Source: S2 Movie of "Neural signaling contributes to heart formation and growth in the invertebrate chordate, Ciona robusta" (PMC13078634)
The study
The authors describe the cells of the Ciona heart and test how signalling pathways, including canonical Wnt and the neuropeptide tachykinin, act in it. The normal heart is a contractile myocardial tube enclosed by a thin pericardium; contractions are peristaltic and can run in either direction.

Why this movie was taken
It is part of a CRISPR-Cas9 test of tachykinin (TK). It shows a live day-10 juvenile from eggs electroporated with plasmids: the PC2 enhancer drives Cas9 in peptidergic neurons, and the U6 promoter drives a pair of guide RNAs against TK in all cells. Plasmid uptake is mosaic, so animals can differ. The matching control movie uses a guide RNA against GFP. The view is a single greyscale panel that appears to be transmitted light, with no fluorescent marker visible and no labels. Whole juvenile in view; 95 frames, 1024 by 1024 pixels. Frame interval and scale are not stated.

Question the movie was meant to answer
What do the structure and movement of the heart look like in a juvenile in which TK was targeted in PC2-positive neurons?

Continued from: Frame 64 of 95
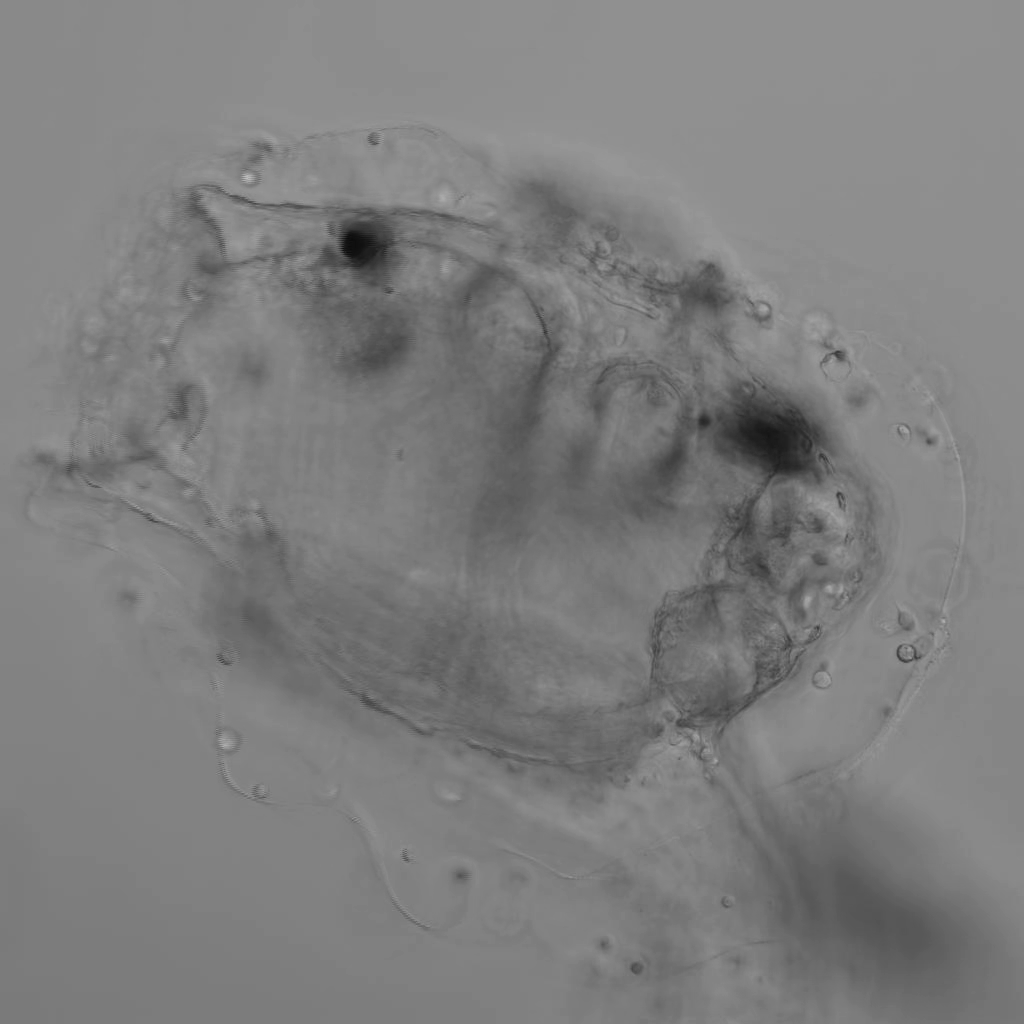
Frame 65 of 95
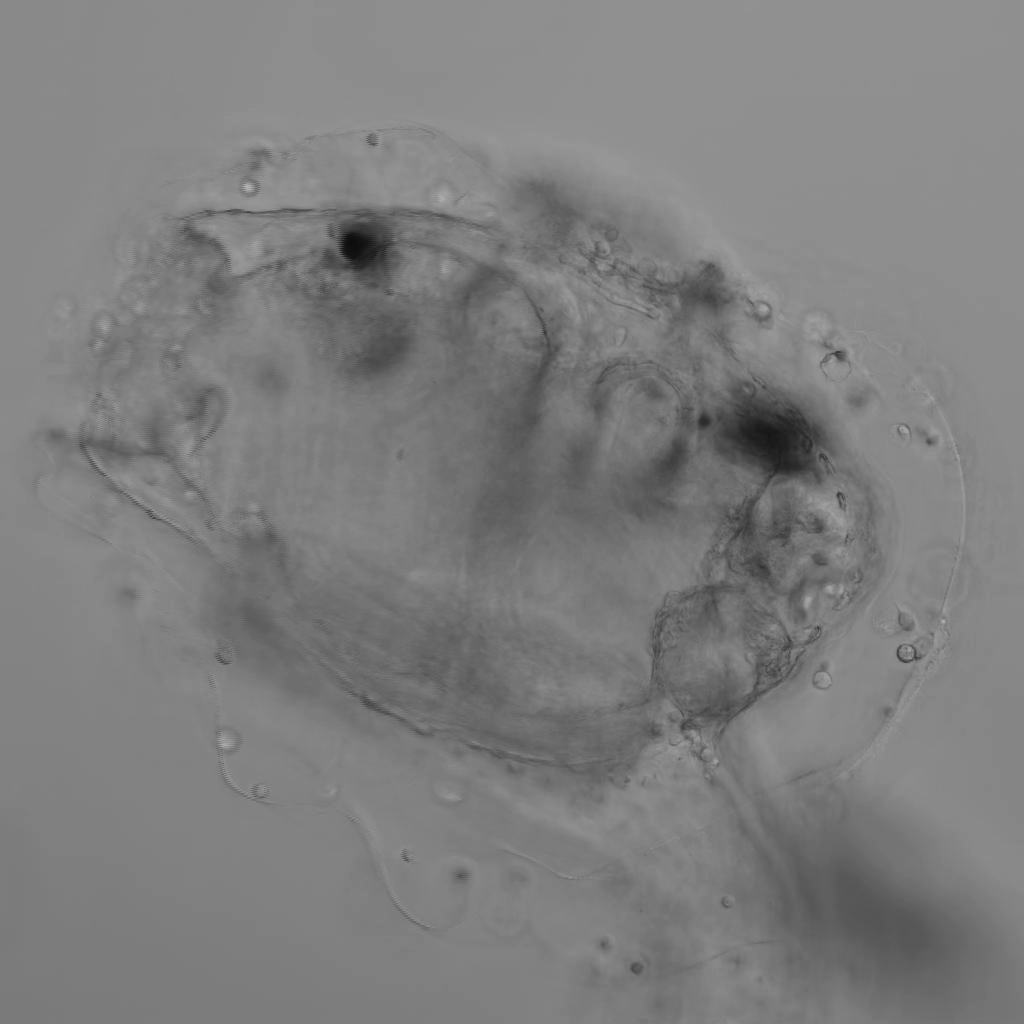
The juvenile now partly closes its oral siphon, about three times as strongly as in its earlier small twitch. Within one frame interval, the dorsal and ventral lips move toward each other, the dorsal lip flattens, the rim is drawn slightly backward and the tentacle-like fold just inside it swings far back. The dorsal pigment, gill slits and stalk hardly move, so this is local shortening rather than another rocking of the body. Circular siphon muscle probably narrows the opening, with some longitudinal pull. In ascidians such contractions are under nervous control and help reject particles or protect the pharynx; the trigger here is not visible. The small body in the pharynx keeps its place, arguing against a forceful squirt.

The heart knot changes form by no more than its usual step, and the sac around it is not deformed, so the siphon contraction neither squeezes the heart nor visibly stops it. The working siphon shows that nerve and muscle still act together in this animal, but it does not test tachykinin loss.

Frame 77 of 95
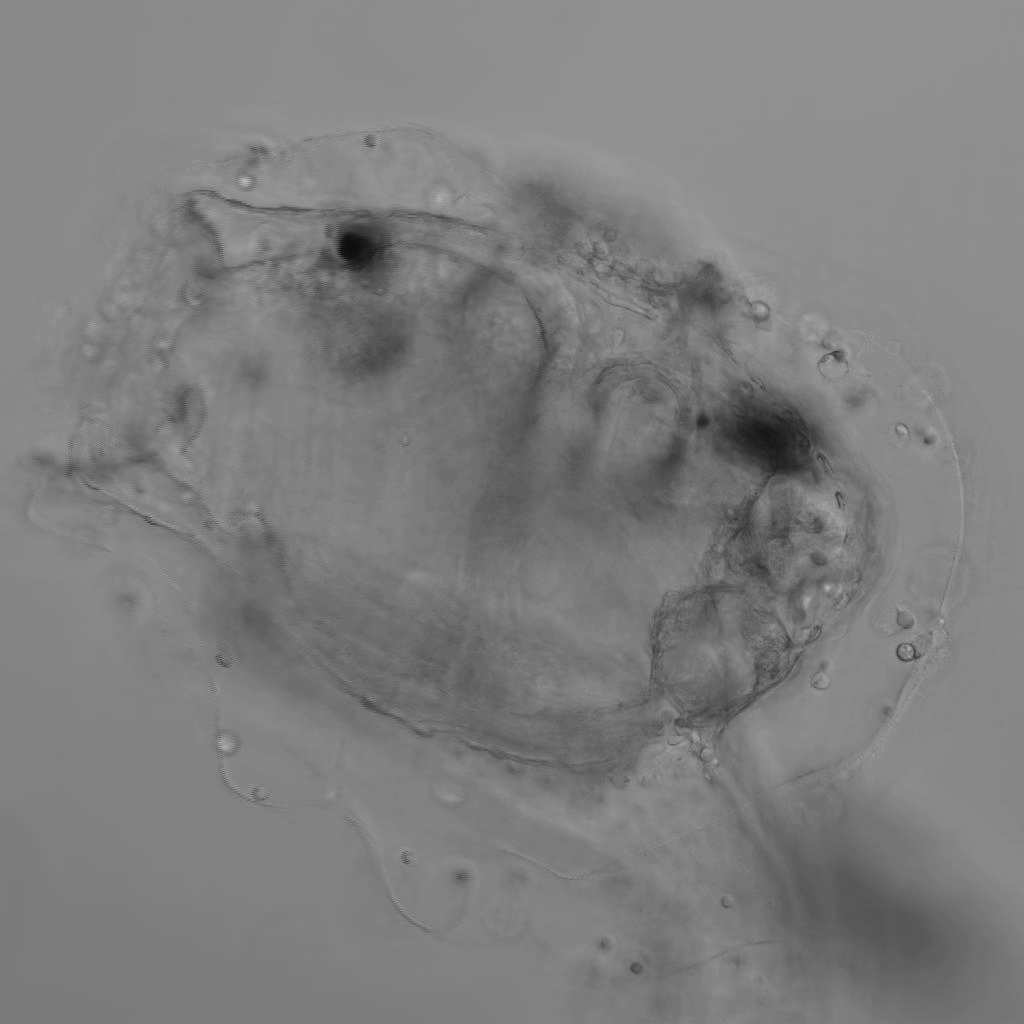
The oral siphon muscle relaxes and the siphon reopens, so the closure was a brief twitch rather than sustained guarding. After staying narrowed for the first couple of frames, the dorsal and ventral lips spread apart and the tentacle-like fold swings forward again. Most of this recovery takes about four frames, with a slow tail afterwards. Closing took one frame, so the siphon contracts faster than it reopens. Ascidian siphons lack a strong opposing muscle set; stretched tunic and water pressure from the ciliary pump probably restore the opening as motor-neuron input ends.

In the pharynx, the small body keeps creeping dorsally through the twitch and now looks like a pale ring, probably from turning or a focus change. Its continued transport suggests the cilia kept working, without any clear arrest.

The heart knot also keeps twitching while the siphon recovers, changing form at nearly every frame with no pause. Its beat therefore does not visibly depend on siphon state, as expected of muscle with its own pacemaker. The clear part of the sac holds its outline and no wave crosses it, so contraction continues without visible pumping.

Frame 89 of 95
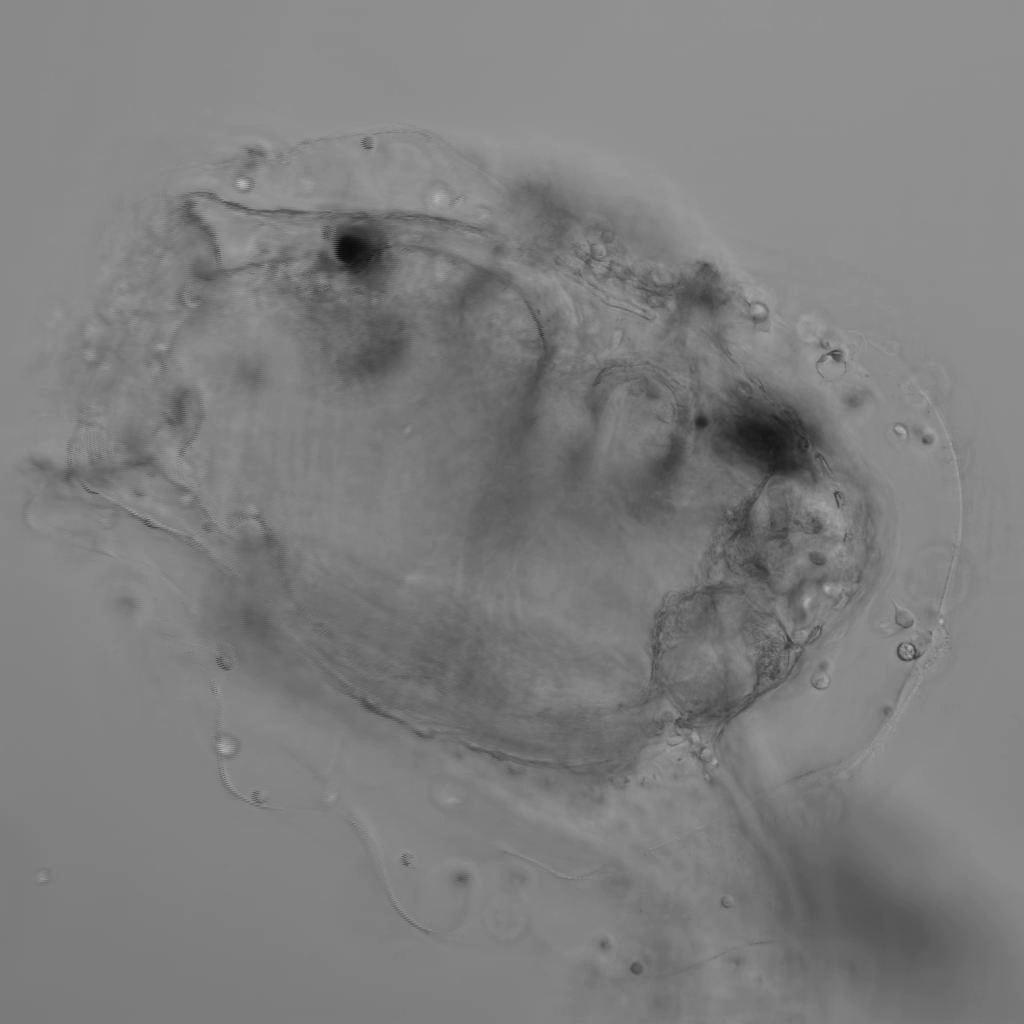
The heart knot keeps up intermittent twitches beside the rear wall of the sac. It tightens at frames 79, 84 and 89, and changes little from frame 85 to 88, another short lull or a run of samples at similar phase. The knot returns to much the same loose form each time, so it is not unwinding into a tube, and the clear part of the sac keeps its outline with no wave. An excitable but bunched myocardium remains the best reading; nothing here reports tachykinin itself.

The pharynx filters undisturbed, with its siphon open and no further twitch. Its small body keeps creeping dorsally at a similar slow pace, while the tissue at the front of the animal shifts slightly ventrally, so body movement is not carrying it. It changes from a pale ring back to a short oblique streak, as it looked elongated before the siphon twitch. This alternation fits an uneven particle slowly turning on a mucus sheet better than a steady loss of focus, though repeated focus shifts remain possible. The siphon muscle therefore appears to have interrupted the opening without any visible lasting change in ciliary transport.

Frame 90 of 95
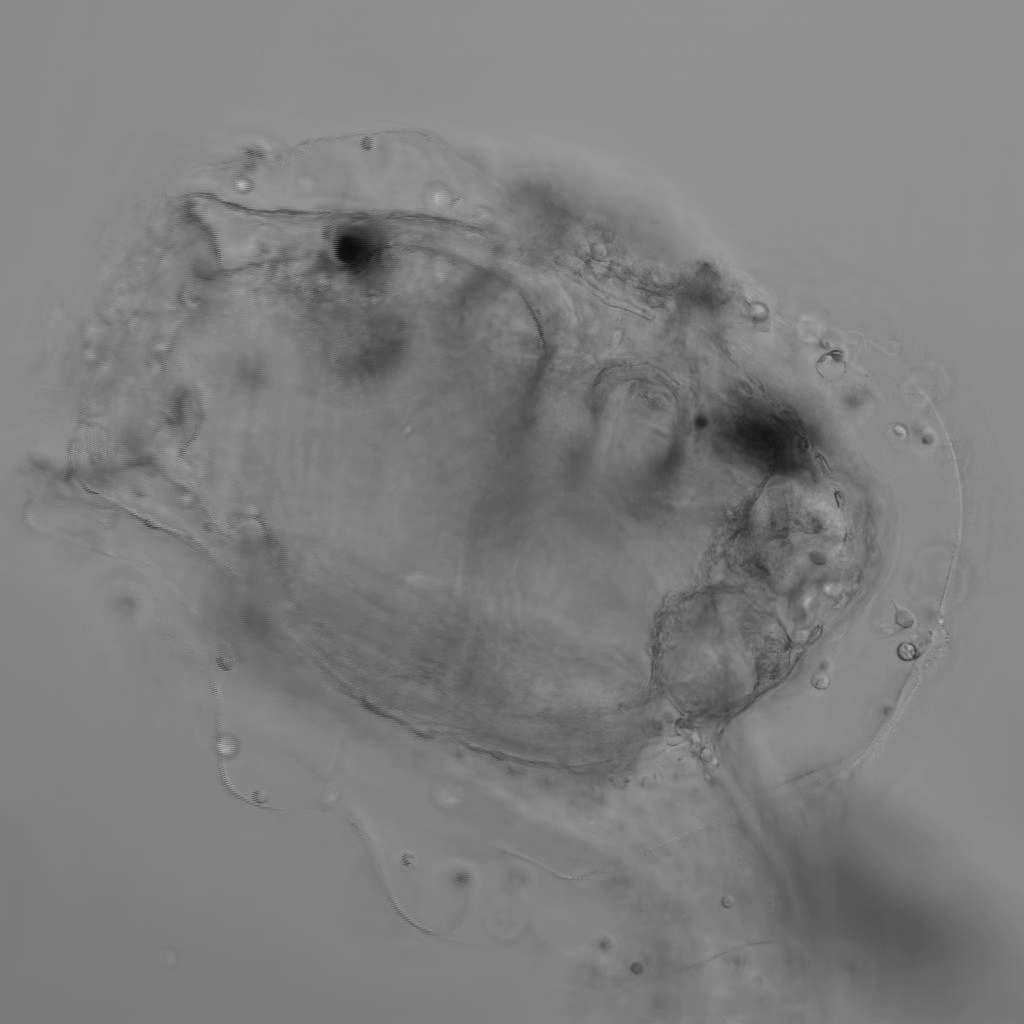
The heart knot loosens after the tight phase at the frame before. Its dark ball opens out in this single interval, while the front wall, the clear interior and the surrounding gut stay still, so this is relaxation of the myocardium itself and not body movement. It adds one more half-cycle to the local beat. No narrowing travels along the sac, and one interval cannot show any tachykinin effect.

The cilia of the rear gill slit probably keep its contents turning. The dark patch under the slit's upper rim gives way to a small ring-like body with paler contents, while the rim holds its shape. Loose particles or cells being spun by the ciliary beat would change this quickly, whereas contraction of the slit should move its border too. The small body in the middle of the pharynx hardly moves, as expected for its slow dorsal creep over one frame.

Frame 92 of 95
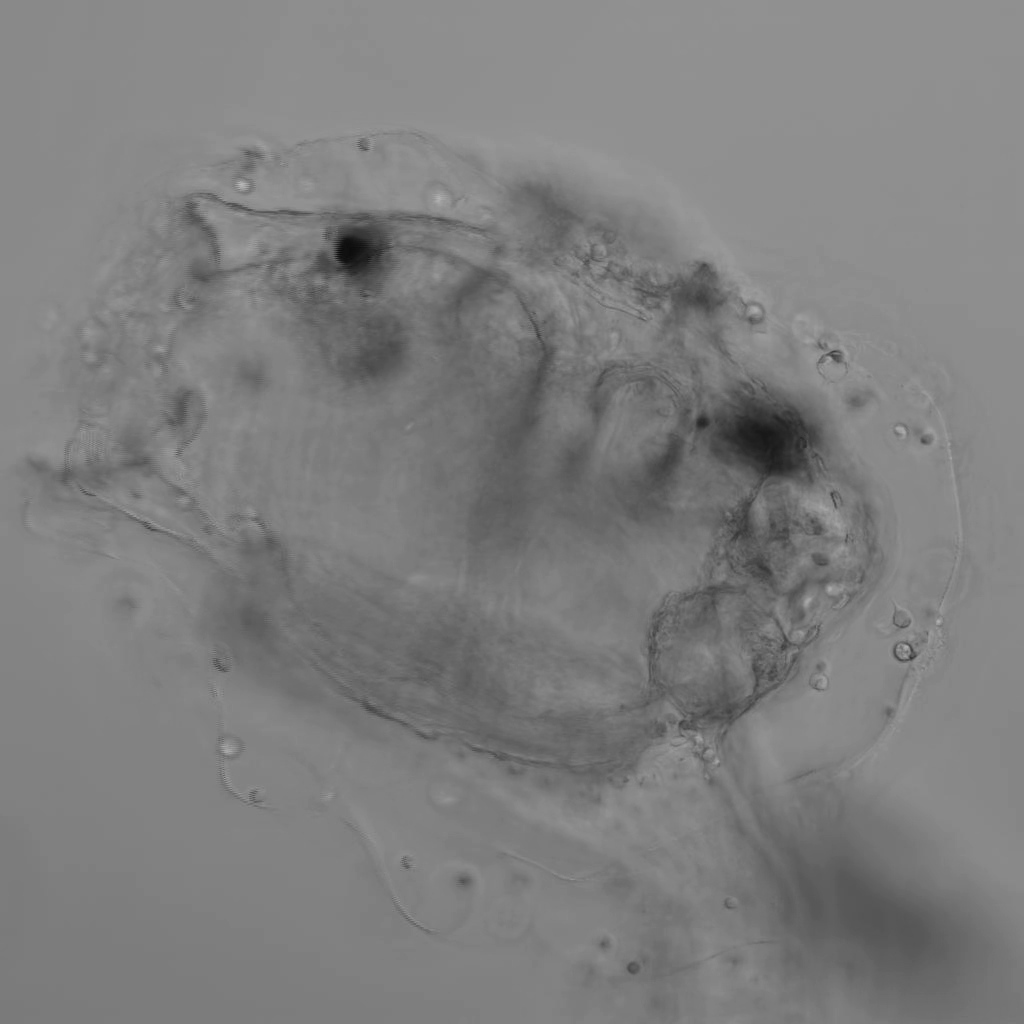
The juvenile rocks again, abruptly but without closing its oral siphon. Over these two frames the upper part of the sac and the rear tunic shift forward, while the lower edge of the sac, the endostyle and the stalk shift backward, and the siphon lips keep their spacing. A body-wall muscle twitch without siphon closure, or a tug through the stalk, could do this. Because the sac is slightly sheared, the changes inside it, including those of the heart knot, cannot be separated from the rocking here and are not evidence of a beat or a travelling wave.

The cilia of the rear gill slit probably continue to turn the loose contents: the small ring-like body breaks up into a blurred patch and then a compact dark smear under the upper rim, while the rim holds its shape. The pale streak in the middle of the pharynx moves only slightly dorsally, as its slow creep predicts, so filtering probably goes on through the disturbance.

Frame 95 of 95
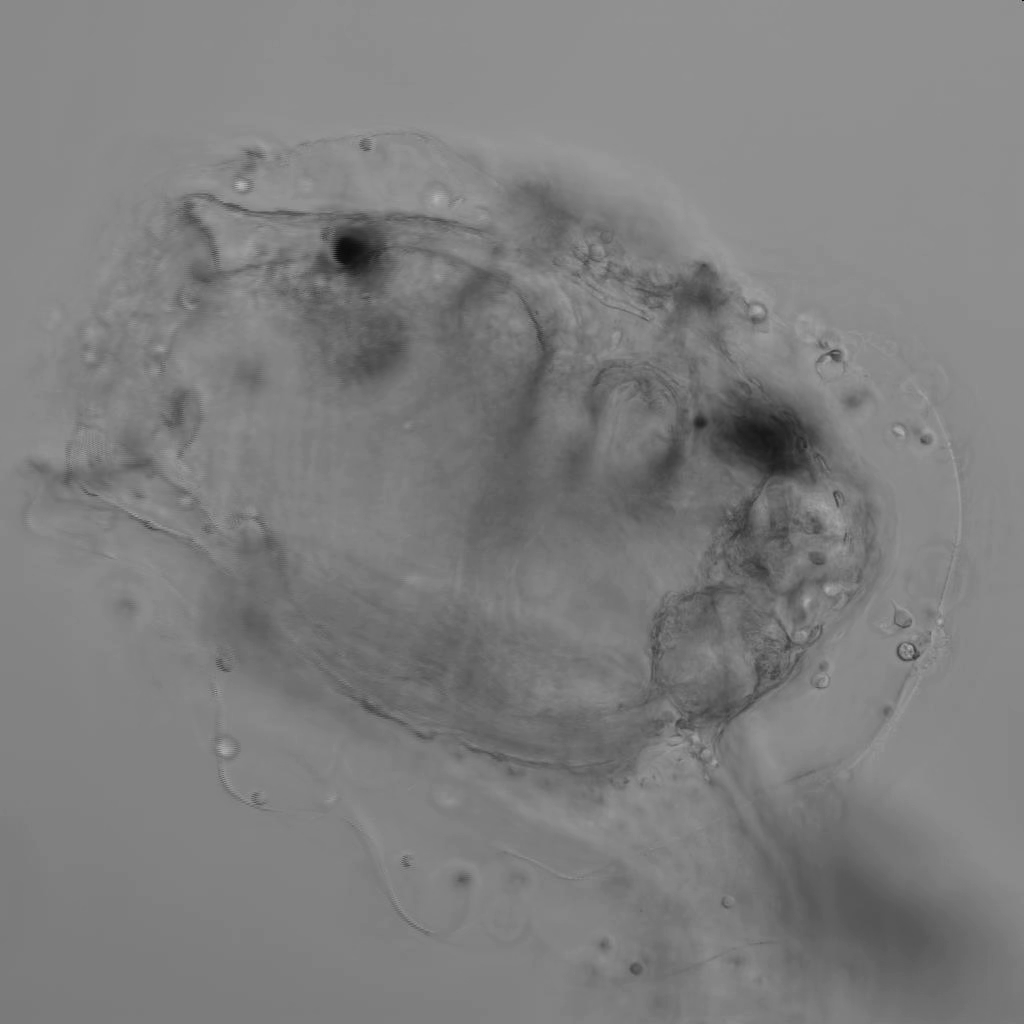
The body settles back from its rocking, and the heart knot is still active at the end of the movie. The upper sac and rear tunic return most of the way within two or three frames. As they steady, the knot shows as a tight, dark ball at frame 94 and looser again at frame 95, while the clear part of the sac carries no wave.

The cilia of the rear gill slit probably keep turning its loose contents: the compact smear becomes a grainy cluster, gathers again, then becomes grainy once more under an unchanged rim. The pale streak in the pharynx barely advances, and the oral siphon stays open.

Across these notes the myocardium looks bunched against the rear wall of a mostly clear pericardium, twitching often but without visible peristalsis, in an animal whose siphon muscle and probably cilia work. In the GFP-guide control, a tube fills the same sac and its walls sweep across it. This difference suggests a disorganised heart tube rather than a silent one. Attributing it to tachykinin loss still needs more animals and evidence of editing.

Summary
This juvenile feeds with ciliated gill slits while its heart, normally a peristaltic tube inside the pericardium, should circulate blood. The frame interval is not stated, so times are frame numbers. The heart is the crinkled sac between endostyle, gut and stalk. Its outer wall is probably pericardium; most of it is clear, and a crumpled knot, probably bunched myocardium, lies against its rear wall. The knot tightens and loosens from frame 1 to 95, for example tight at frames 2, 9, 14, 24, 39, 55, 84 and 94, with short lulls near 10 to 13, 44 to 47 and 85 to 88. The sac around it keeps its outline and no constriction crosses it.

The whole animal rocks at frame 17 and settles within a few frames, with a small oral siphon twitch at 19. At frame 65 the siphon closes more strongly within one interval, holds to about 67 and mostly reopens over four frames. The body rocks again at 91 to 92 without siphon closure. In the pharynx a small body creeps dorsally from frame 1 to 95, probably on a cilia-driven mucus sheet. Rear gill-slit contents rearrange under a steady rim, probably stirred by cilia.

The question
The movie answers well for this one animal. Structure: no open tube spans the pericardium; the probable myocardium is a compact knot about a third of the sac's width, with fine striations fanning from it along the wall. Movement: the knot contracts and relaxes in place, changing about four times as much per frame as the rest of the sac, without visible peristalsis. In the PC2 GFP-guide control the tube fills the sac and its walls sweep across it, with cells passing inside. The heart here is thus active but disorganised, and probably pumps poorly. Rate and direction cannot be given, because the interval is unknown and the beat may be faster than the sampling. A wave inside the knot or at another depth, or a pericardial body (a clump of shed muscle and blood cells, PMC8166686) adding to the knot, remains possible. One mosaic animal without evidence of editing cannot prove that tachykinin loss is the cause.

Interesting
1. The myocardium still twitches although the tube is bunched. Tachykinin from the peptidergic neurons that ring both ends of the adult heart (PMC7002689) may help keep the tube in shape or coordinated, while the muscle's own excitability survives. The companion tachykinin-receptor crispant, edited in heart-lineage cells, also shows a clump in a partly clear pericardium, which fits. Confidence is high for the local twitching, moderate for the collapse, low for the mechanism. Myocardial membrane and calcium reporters in edited and control animals would separate lost shape from lost coordination.

2. Cells just outside the lower front corner of the sac shift slowly and show no surge with the twitches, whereas cells move inside the control heart. Circulation may be feeble. Confidence is low because these cells may be fixed or outside the blood path. Tracking labelled blood cells would test it.

3. The pharyngeal body keeps moving dorsally through the siphon twitch, so feeding cilia may continue during a mild siphon response instead of arresting. Confidence is moderate for the motion, low for the mechanism, since drifting water could mimic it. Fluorescent beads and high-speed imaging of cilia during gentle siphon touch would test this.

